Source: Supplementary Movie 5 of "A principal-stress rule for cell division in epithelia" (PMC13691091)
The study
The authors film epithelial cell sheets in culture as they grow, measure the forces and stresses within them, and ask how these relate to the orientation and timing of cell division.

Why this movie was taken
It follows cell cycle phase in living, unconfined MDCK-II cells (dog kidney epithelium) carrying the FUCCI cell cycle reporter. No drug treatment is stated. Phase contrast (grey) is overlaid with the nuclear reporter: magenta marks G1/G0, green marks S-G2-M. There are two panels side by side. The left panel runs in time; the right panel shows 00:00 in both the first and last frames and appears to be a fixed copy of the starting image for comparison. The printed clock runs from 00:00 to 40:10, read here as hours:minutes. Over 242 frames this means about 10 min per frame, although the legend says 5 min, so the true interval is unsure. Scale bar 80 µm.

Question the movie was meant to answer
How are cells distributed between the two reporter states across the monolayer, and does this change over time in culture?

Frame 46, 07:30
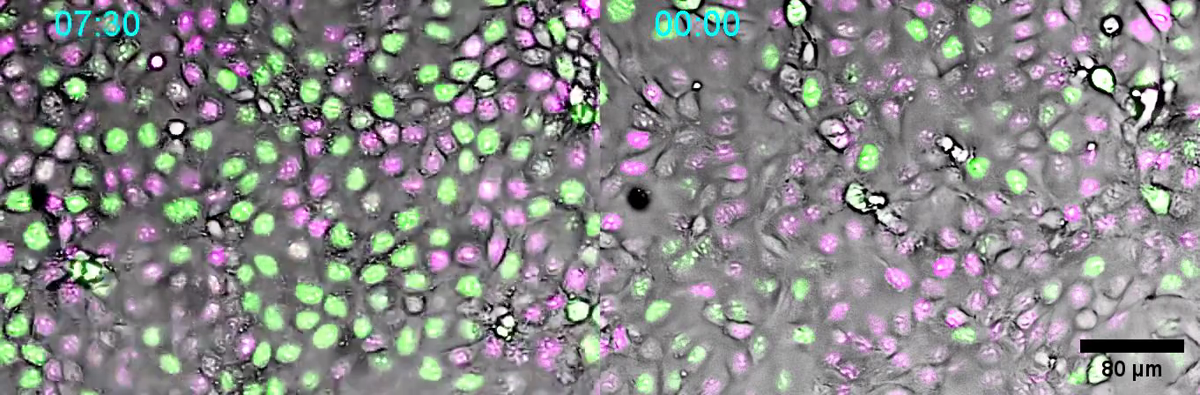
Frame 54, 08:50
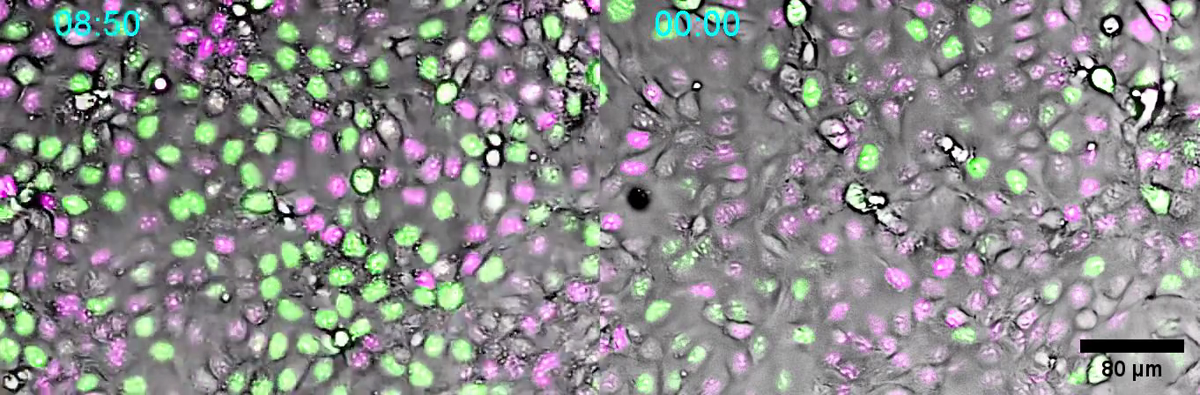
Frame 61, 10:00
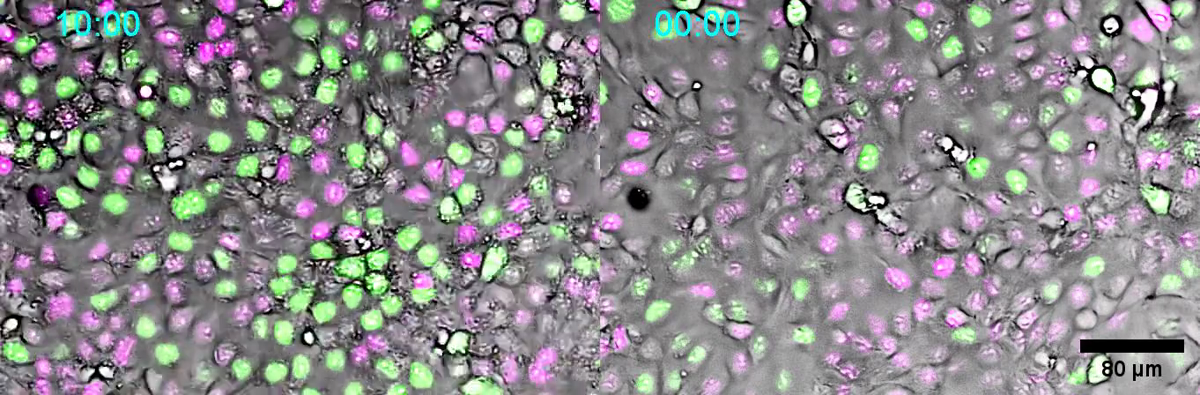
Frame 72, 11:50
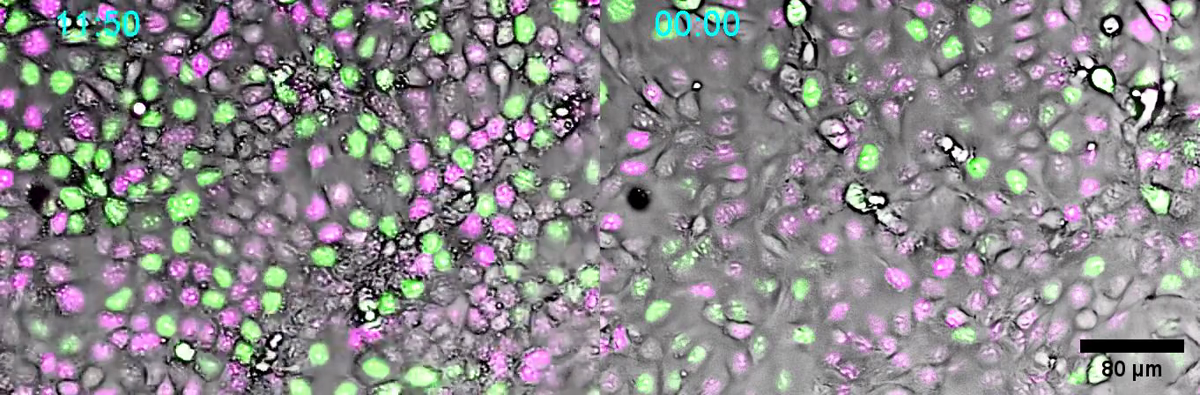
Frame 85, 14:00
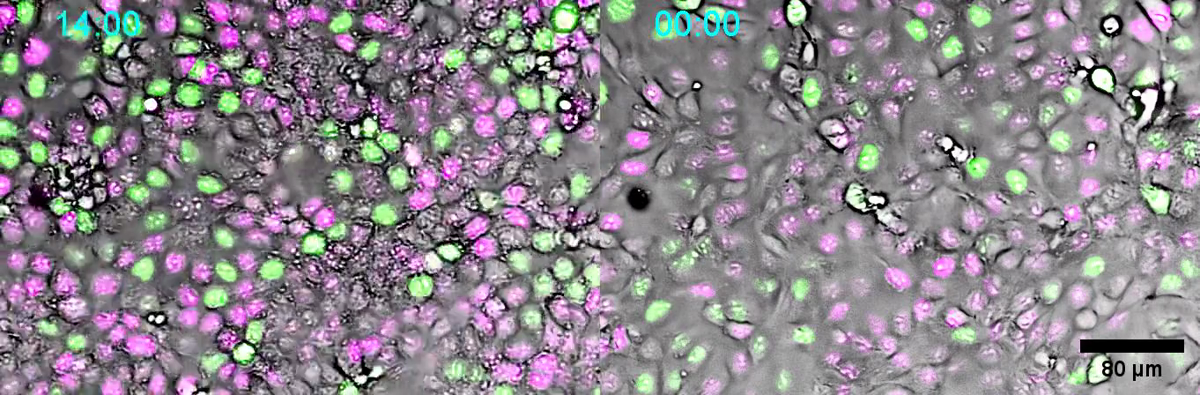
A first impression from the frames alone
S-G2-M neighbours draw together shortly before dividing as a group. The same order appears twice. Separate S-G2-M nuclei come closer together over about an hour, then the group rounds and loses label cell by cell; in the central cluster the loss passes from one side to the other. Known work links stretch to division, so apparent local compaction before grouped mitosis is unexpected and bears directly on a study of stress and division timing. A local contraction could bring G2 cells together, or several cells preparing to round could pull on one another. Rounding, refractility and focus could exaggerate the compaction.

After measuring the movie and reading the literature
Neighbours close in while a cell rounds up
In one growing kidney-cell sheet, neighbours on average move in during the last three or four frames before a cell splits; one of the two groups picked out also shrank by a fifth beforehand, but shrinking did not detectably predict which cells would divide.

As this dog-kidney cell sheet fills up, many S-G2-M cells divide within a few hours of one another. The first reader saw two groups draw together for about an hour and then divide, and suggested that compaction precedes grouped mitosis. The result that counts most goes against a general rule: looking forward in time, closure did not detectably predict which green cells would divide (1521 cell-times, 526 before a division), though the interval is wide.

I tracked green nuclei and used loss of green as the time of division; in a random montage of 24, nearly all were true mitoses. The movie shows no repeated frames or large drift.

One of the two groups behaves as described. Nine central cells kept their spacing until about frame 46, then closed by 21% by frame 55, before the first of them rounded. Non-dividing neighbours closed by 5-8%, but there were only 4-6. Four other cells in or near the patch divided in that interval, yet summed average rounding pulls predict only 2% closure. Ordinary rounding therefore does not explain it.

The dark-body group does not repeat this. Its closure before rounding is ordinary for the sheet, and non-dividing neighbours closed equally. A directed spread of label loss is not established in either group.

Averaged over 133-170 mitoses, the strong effect comes later. Neighbours close in during the last three or four frames and move out again some frames after the split. It is not seen at every distance: nothing is resolved at 8-20 px, and farther cells still move in just after the split. Before rounding there is a weak approach of 0.2-0.3% per frame, clear only where other cells nearby had recently divided. A small own-mitosis term survives adjustment for neighbours, so a weak real effect is not excluded.

My reading is that rounding draws neighbours in, and that the central cluster was a large local contraction in a patch of late-cycle cells. Both causes are inferred; no forces were measured in this field.

The paper plots stress around single divisions, not neighbour spacing; its supplementary curves are nearly flat until the last half hour. Its main figures could be read only through legends. Rounding MDCK cells are known to deform their surroundings, and crowding is reported to prolong G2. The other movies opened lack a cycle reporter. A fair test needs several FUCCI fields with traction maps and groups chosen before they contract.

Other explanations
A) Local compaction precedes or promotes grouped mitosis as a rule (about 10%). For: central cluster, 1 of 2 groups; own-mitosis term; mitoses with at least 3 near-synchronous neighbours, -0.0073/frame at lags -11..-5 (n=16, CI -0.0114 to -0.0031), which may be dominated by the central cluster (not separated); green-only start-selected neighbours before rounding, -0.090 (n=8, CI -0.178 to -0.004). Against: forward test; dark group; green+magenta neighbours before rounding, -0.024 and -0.028 (n=71, 74), both CIs including 0.

B) Late-cycle cells contract together before visible rounding, central cluster only (about 20%). For: 21% against 2% predicted from rounding pulls; the prediction is crude (local mean flow subtracted, 100 px cut-off). Against: lone mitoses show no clear pre-rounding compaction (60 px: -0.0018/frame, n=73, CI -0.0047 to 0.0011; 35 px: -0.0049, n=56, CI -0.0118 to 0.0012). No force data.

C) Optical or segmentation effect (about 5%). Against: distances are between nucleus centroids and the central fall came before its members became refractile. Crowded granular texture could still bias tracks, and rounding changes nucleus outline.

D) Choosing groups that look tight at the end: real but partial. End-selected null regions have medians of 0.90-0.98 against 0.79.

E) Grouping from shared cycle age rather than triggering. Mitoses cluster modestly (45 px, 8 frames: 105 pairs against 80.7 expected, p=0.0005; 30 px, 2 frames: 12 against 9.2, p=0.21). The test does not separate age patches from triggering.

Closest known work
Nearest: PMC4696517 (opened by keyword). MDCK cells deflect nearby micropillars as they round, making space. Same cell line and stage; it measures force on pillars, not neighbour motion in a flat sheet. Left as new: only the measured average inward then outward movement of neighbours in one unconfined sheet, a modest addition.
PMC13691091 (source, opened): stress around single divisions; no neighbour-distance or group analysis found.
PMC7617330 (opened by keyword): higher density lowers E-cadherin tension and prolongs G2, while raised tension induces mitosis. It points the opposite way to compaction promoting division, on longer scales.
PMC7423972 (abstract only): review of mitotic rounding mechanics.
PMC6381790 (abstract only): shape and stress in orienting and cueing division in Xenopus.
Eight searches found no report of pre-rounding compaction of late-cycle groups; open PubMed Central only.

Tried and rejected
Optical-flow ring divergence gave the same sign pattern (convergence at lags -4..-1, later expansion) but correlated poorly with tracked motion (0.04 and 0.18), so it is not relied on. Window-based distance ratios: unclear before rounding for green+magenta neighbours; green-only samples of 8-19 mitoses disagree with each other depending on how neighbours are chosen. Mitosis detection in Movie 2 failed twice. The last script stopped on an error after the forward-test slope, so the per-strain table, the version without the central region, and the share of individual mitoses with closure were not obtained. Neighbour-based analysis covers frames up to about 128 only. Early G1 nuclei carry little label and are missing from neighbour counts.

